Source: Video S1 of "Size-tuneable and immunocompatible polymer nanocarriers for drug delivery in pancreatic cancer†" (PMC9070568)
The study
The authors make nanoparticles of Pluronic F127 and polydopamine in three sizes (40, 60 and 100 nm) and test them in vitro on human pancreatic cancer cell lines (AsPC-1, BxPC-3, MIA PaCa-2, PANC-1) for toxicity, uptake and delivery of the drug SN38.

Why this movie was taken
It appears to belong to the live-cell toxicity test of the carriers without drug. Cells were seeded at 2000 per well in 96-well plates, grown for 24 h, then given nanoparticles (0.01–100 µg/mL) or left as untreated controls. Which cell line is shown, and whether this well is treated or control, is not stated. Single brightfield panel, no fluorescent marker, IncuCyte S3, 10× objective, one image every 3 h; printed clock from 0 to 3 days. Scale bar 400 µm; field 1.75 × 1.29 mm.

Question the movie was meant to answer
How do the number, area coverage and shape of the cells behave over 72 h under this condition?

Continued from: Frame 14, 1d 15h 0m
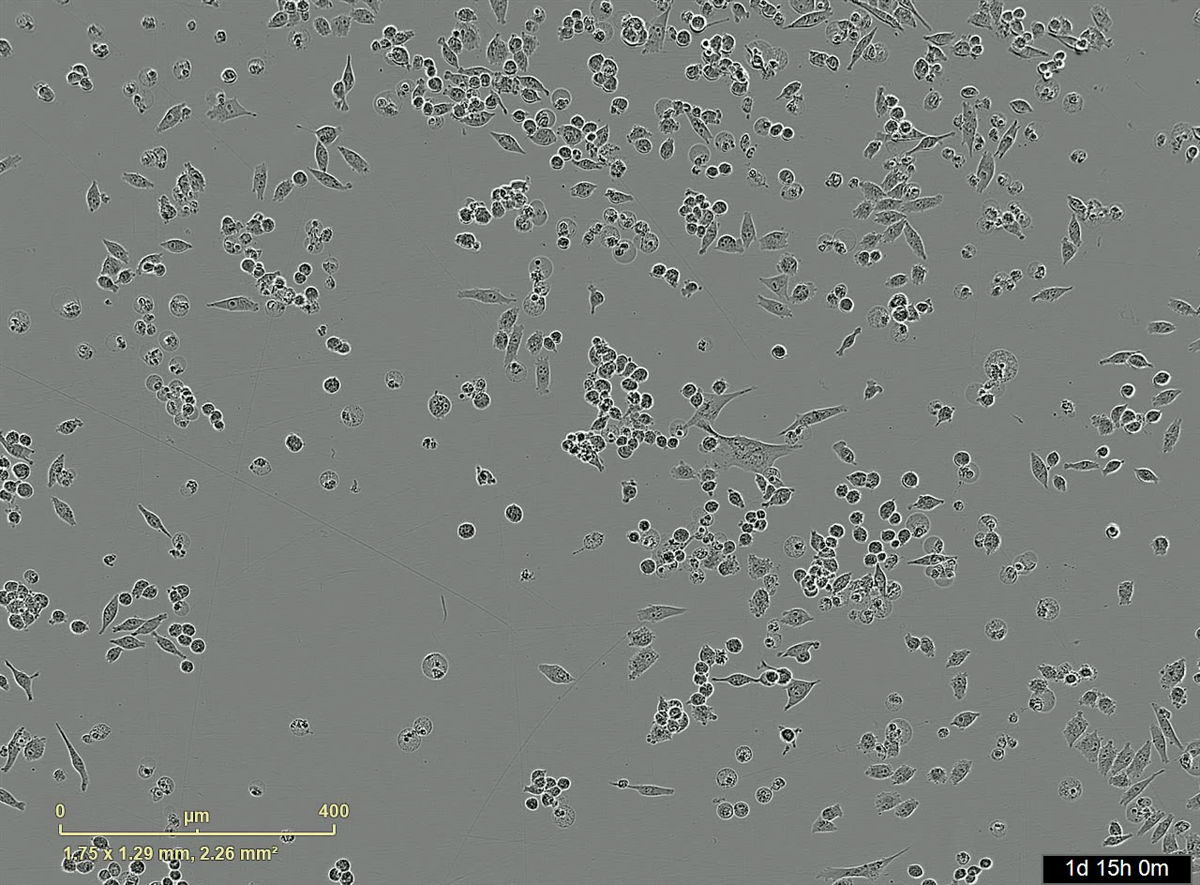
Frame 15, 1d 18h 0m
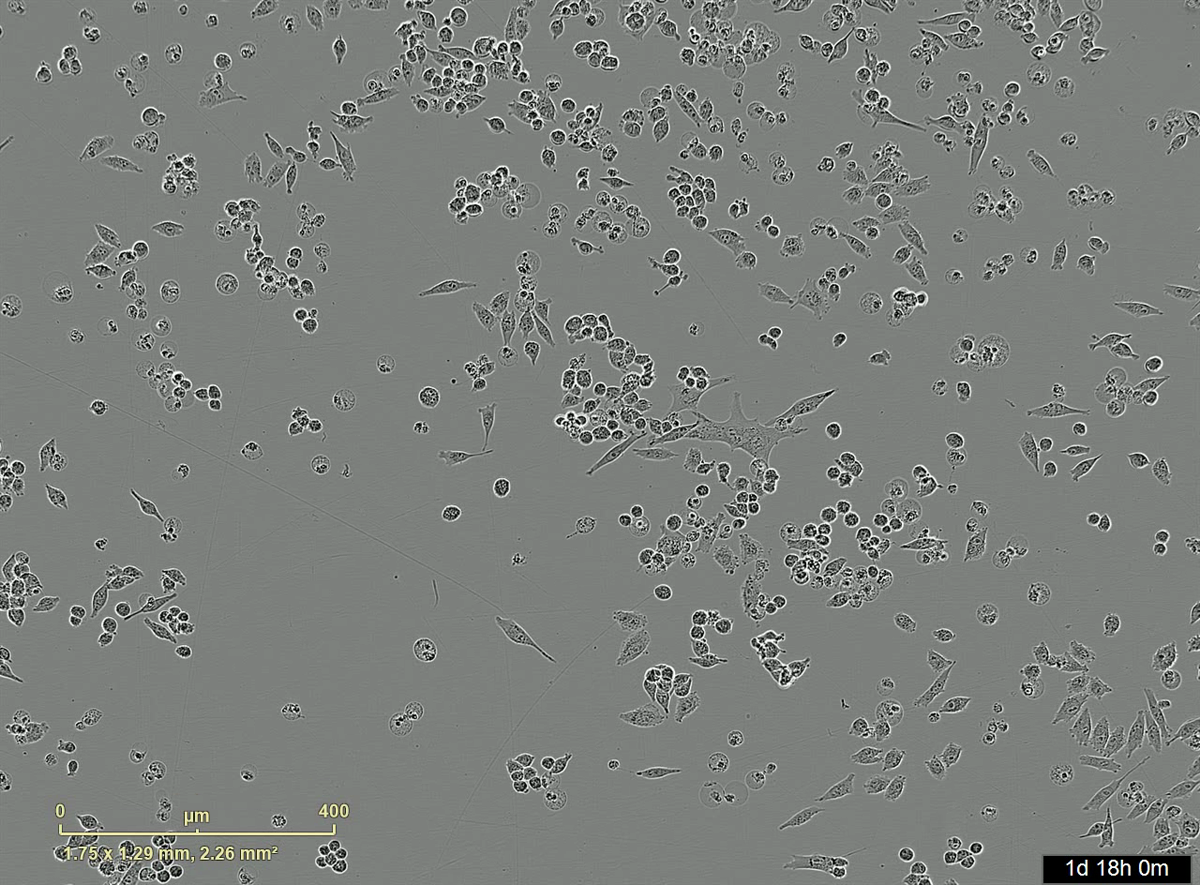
The giant central cell has given up its two-ended shape and spread into a star again. It sends arms upward, downward and toward the spindle on its right, with concave edges between them, so actin protrusion continues while contraction between adhesions keeps its shape unstable. Its last repolarisation was therefore brief.

Beside it, long spindles now fringe the lower edge of the left cluster, probably compact cells that gripped the substrate and flattened. By contrast, the upper-central compact group gains round cells as neighbouring spindles disappear, so rounding up may explain as much of this gain as division. In the open lower field, an isolated spindle has advanced several tens of micrometres and trails a thin tail, fitting front protrusion with slow rear release.

The large sphere above the scale bar is almost certainly dead rather than dividing: it has sat on the same spot for 6 h with the same dense mass on one side, and it is now losing volume instead of splitting. Dying cells here therefore do not all stay swollen. Balloons have also appeared in a formerly compact group at far right, so patchy lysis continues.

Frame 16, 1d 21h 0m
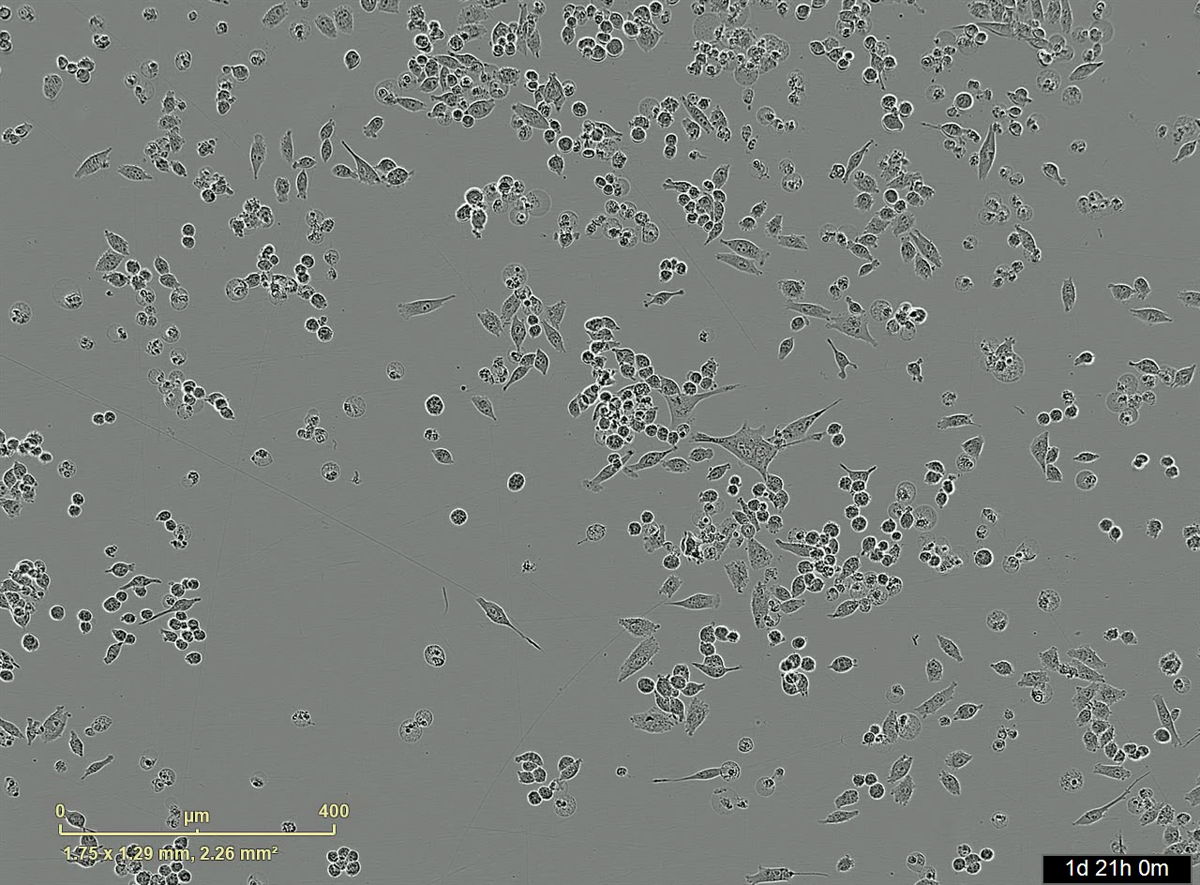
Cells are probably still dividing while they switch shape. A single round cell just beyond the giant cell's right arm is replaced by two smaller touching cells, as expected of mitosis. In the open area above, a large round cell with two spiky neighbours gives way to four small round cells beside a spindle, so at least one division is likely, although arrivals could contribute.

The giant cell has withdrawn its upper arm to a spiky stub, while its side and lower arms remain. Contraction has probably overcome the weaker adhesions on that side, leaving a taut triangle. The isolated spindle in the open lower field has kept its heading for a further 50–55 µm, its tail still trailing. At nearly 20 µm per hour it crawls steadily, and so far its front–rear polarity looks more stable than the giant's.

Spindles at lower right have rounded and clumped. The sphere above the scale bar keeps shrinking in place without dividing, as expected of a corpse. Older balloons persist across the field.

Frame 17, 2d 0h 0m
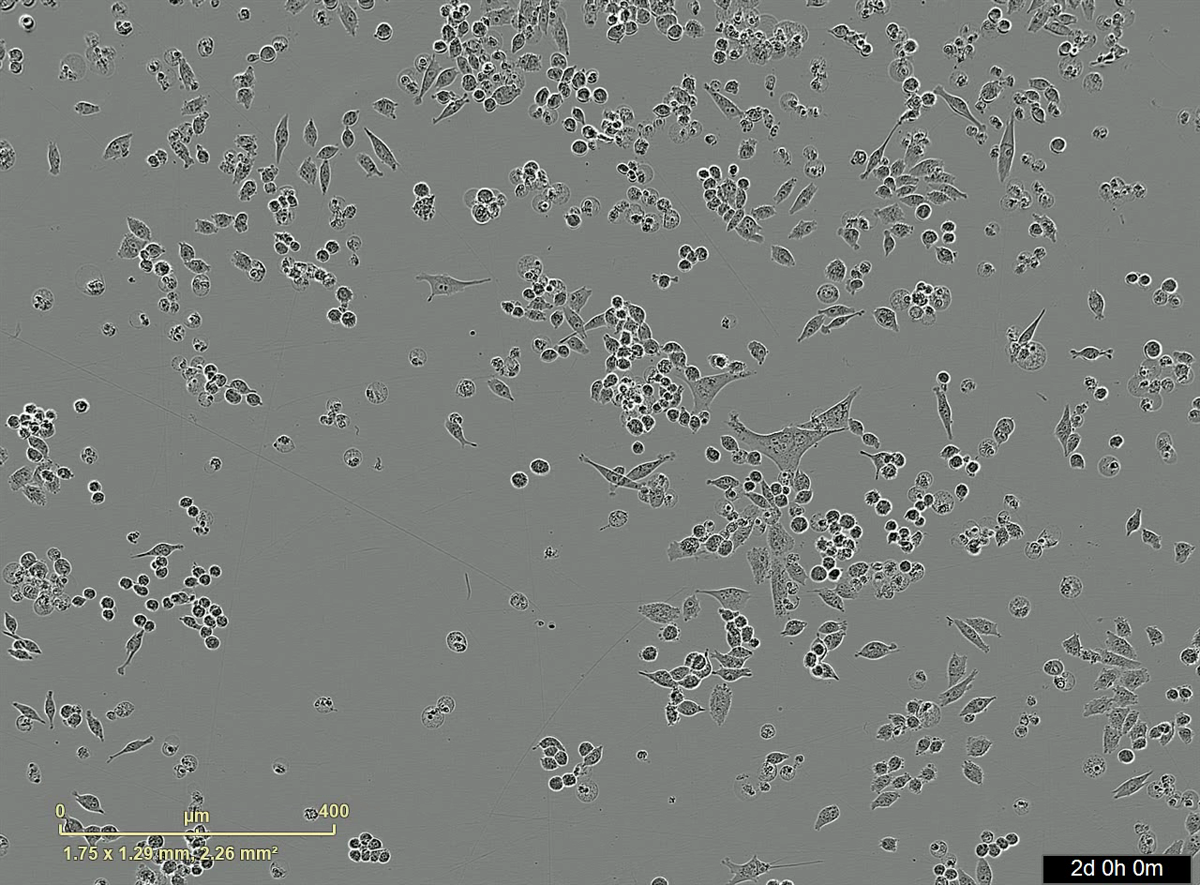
The isolated spindle in the open lower field has probably died within 3 h of crawling steadily. It is now a compact granular body, about a third of its former area, where the cell body lay. Small fragments lie along the line of its former trailing tail. The cell probably rounded up and left pieces of its still-anchored rear behind; early death is likelier than mitotic entry because the body is small, granular and no longer smooth-edged.

The giant cell keeps its three-armed shape, but its spiky upper stub has smoothed into one inward-curved edge, fitting completed contraction there. Its left arm has thickened, and its right-hand partner has spread from a spindle into a broad triangle, so protrusion continues.

Two spindles have moved away from the left cluster's lower edge. Beside them lie pale granular cells, absent 3 h ago, probably newly lysing. In the compact group above and right of the giant cell, a second balloon has joined the first, so lysis persists alongside active spreading.

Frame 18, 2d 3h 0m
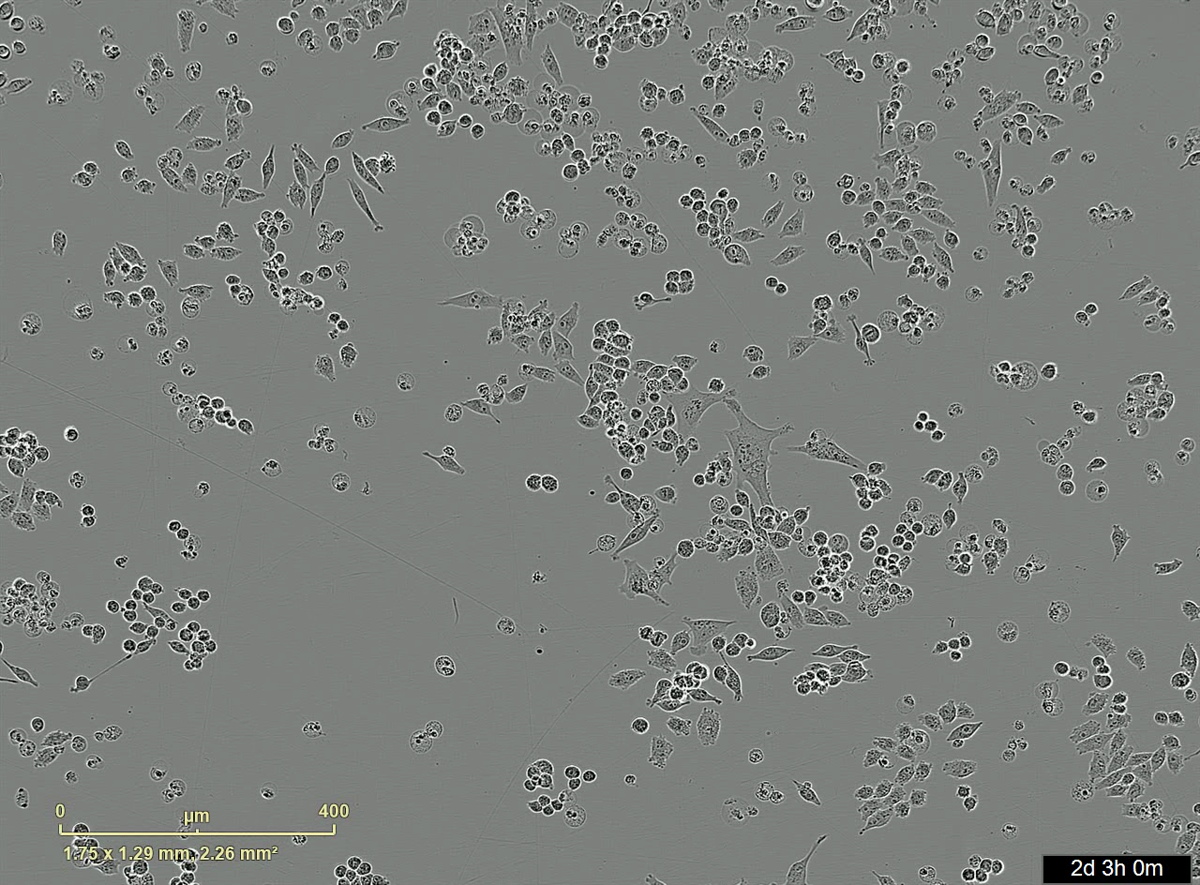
Division is now directly visible beside continuing lysis. Above and right of the giant cell, a large polygon has rounded into a smooth sphere crossed by a straight bar, which is what condensed chromosomes look like lined up at metaphase. Closer to the giant, a lone spindle is replaced by two small touching round cells, as if it had just divided. Farther right, a spindle and its round companion give way to four small round cells, although arrivals cannot be excluded there.

The giant cell has repolarised again and parted from its right-hand partner. It withdrew the broad side contact, then lengthened downward, while an upper arm now meets the neighbour above. Contraction and renewed protrusion probably remodelled its adhesions together; the partner is now a separate tapered cell.

The pale cells near the left cluster's moving spindles persist as thin-walled balloons, supporting lysis, and a bright compact group in the upper centre has swollen into balloons around granular remnants. The granular body in the open lower field has neither moved, divided nor respread, supporting death there.

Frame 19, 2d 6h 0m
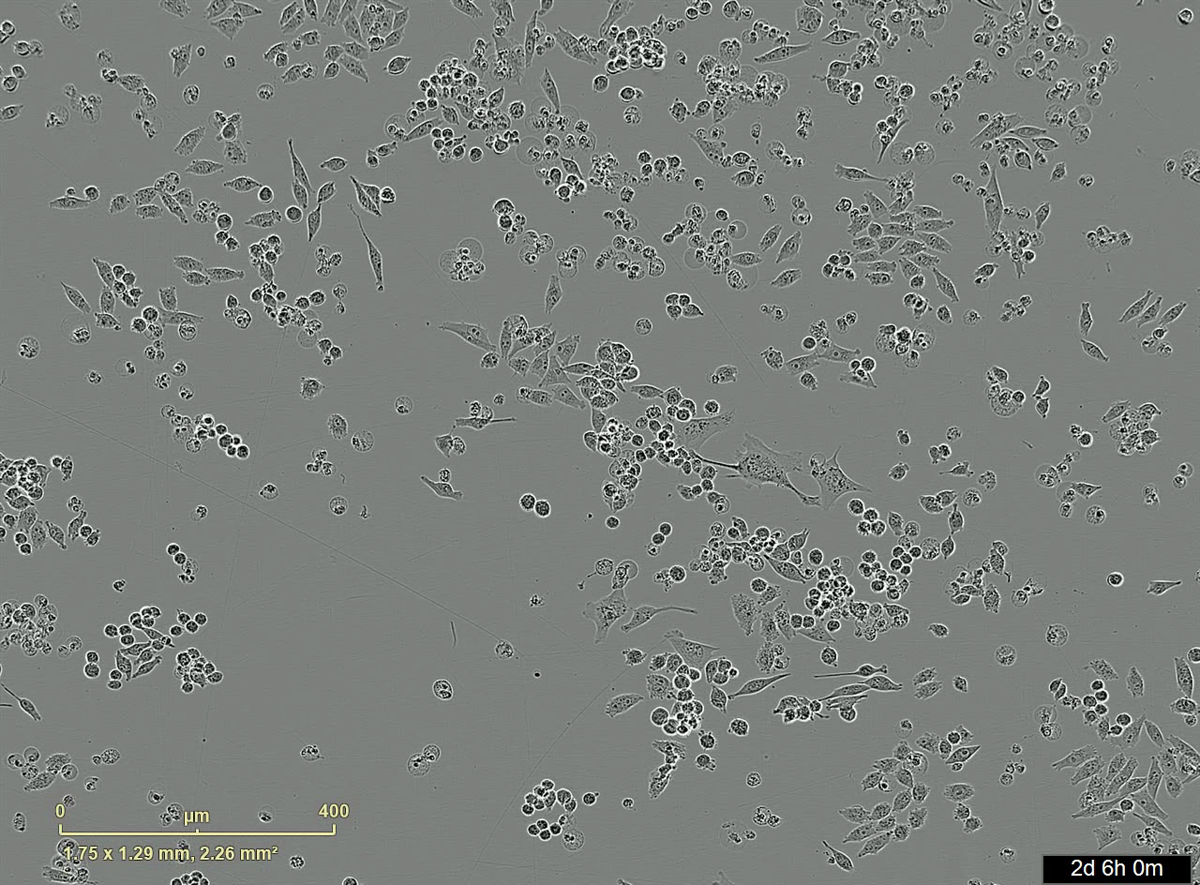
Mitosis has run to completion above and right of the giant cell: where the sphere with its metaphase-like bar sat 3 h ago there are now two round touching cells, so normal division occurs within a few cell widths of old balloons.

The giant cell has turned its polarity axis through roughly a right angle, pulling in its long lower process and broadening beneath a jagged, sheet-like edge. A thin, taut process still ties it to the cluster on one side, while a thick arm again reaches its right-hand partner, now star-shaped. Their parting was therefore short-lived. Contraction probably drew in the old ends while firm adhesions held the new ones.

Smaller cells also favour spreading. At far right, a compact group opens into several separate spindles. In the left cluster, a spindle's front advances roughly 60 µm after allowing for field shift, but its rear barely moves, leaving a long tail; adhesion release probably lags behind protrusion.

Lysis continues: a bright, compact group in the upper centre now contains pale balloons around granular remnants, and another appears beside the spindles below the giant. The granular body in the lower open field is unchanged.

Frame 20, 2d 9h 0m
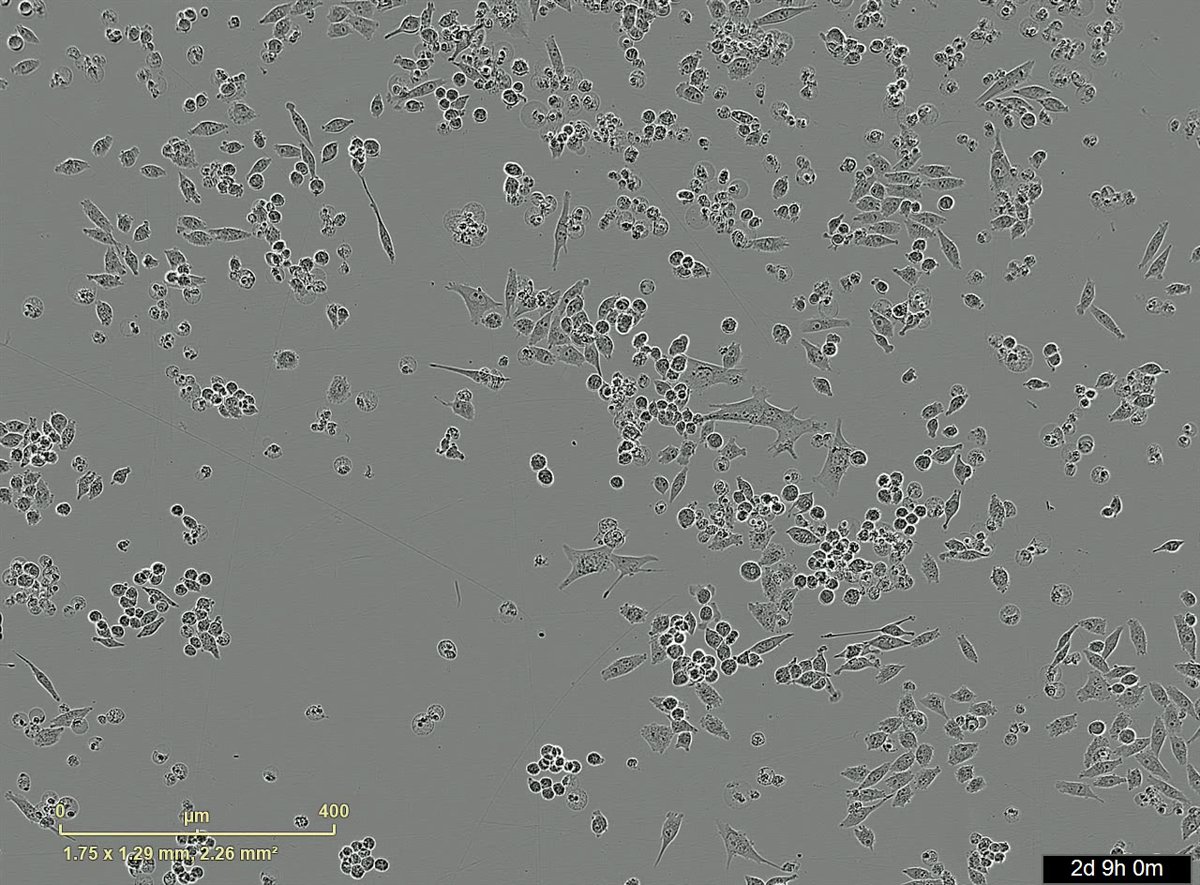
The giant cell is repolarising again. Its thin tie to the cluster has thickened into a broad wedge, while its opposite side has split into short, jagged arms and lost contact with the partner. Probably protrusion filled in along the firm cluster-side adhesion as contraction retracted the other end. The partner has changed from a star into a tall triangle, so their contact stays transient.

In the left cluster, the tailed spindle keeps its heading, but after allowing for field shift its front gains only about 15–20 µm. Its body slides forward while the rear stays anchored, drawing the tail thinner, which supports slow rear release. Below the giant, a broad cell and a tailed spindle have met, and the spindle has put out new processes.

A granular polygon near the dense cluster has probably rounded into a large, smooth sphere, entering mitosis or beginning to swell. At far right, a compact group now includes a balloon, so lysis continues. The body of the former spindle in the open lower field now shows a faint, pale membrane bulging from one side; after 9 h without movement, this supports the view that the cell is dead.

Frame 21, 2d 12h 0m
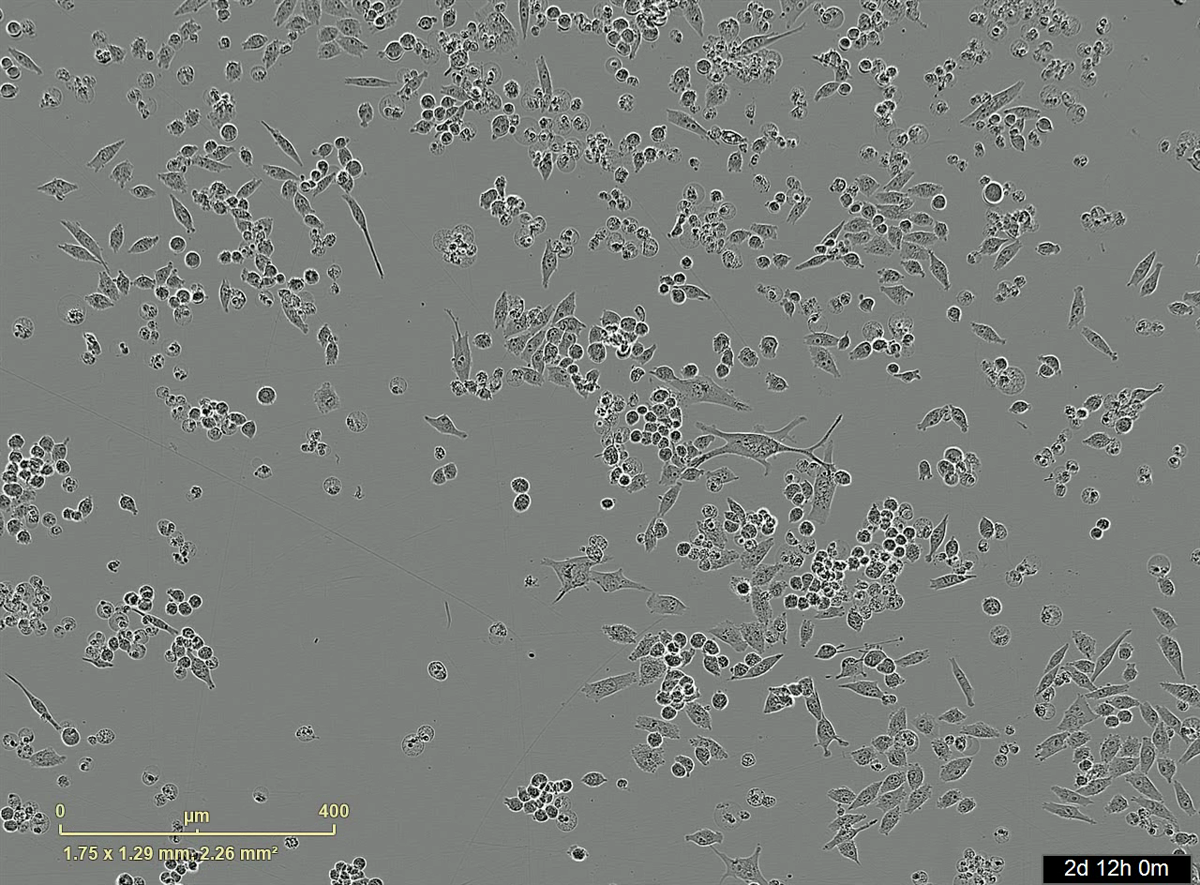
Polarity here proves reversible. At lower right, a spindle that trailed a thin tail now has its compact body near the old tail tip, with a thin process pointing the other way. After allowing for field shift, the body has moved roughly 80 µm while the knob at its former front stayed put. The cell therefore probably contracted toward its rear anchor without letting go in front, so its old front was drawn out into the new tail. The tailed spindle in the left cluster also seems to shift its body back while its front stalls. Slow rear release is thus not the whole story: an anchored tail can become the new front.

The giant cell has narrowed into several long, tapered arms, and one rejoins its right-hand partner. Contraction probably emptied the sheets between firm adhesions, while protrusion lengthened the arms.

The large sphere near the dense cluster is gone; a small, dark round body now lies on a ragged, flattened one. Two daughters, one already spreading, would explain this, but a condensed dying cell is also possible.

Lysis is breaking out inside the compact group at lower left, where several bright round cells have become pale balloons together. The dead cell in the lower open field keeps its pale bulge.

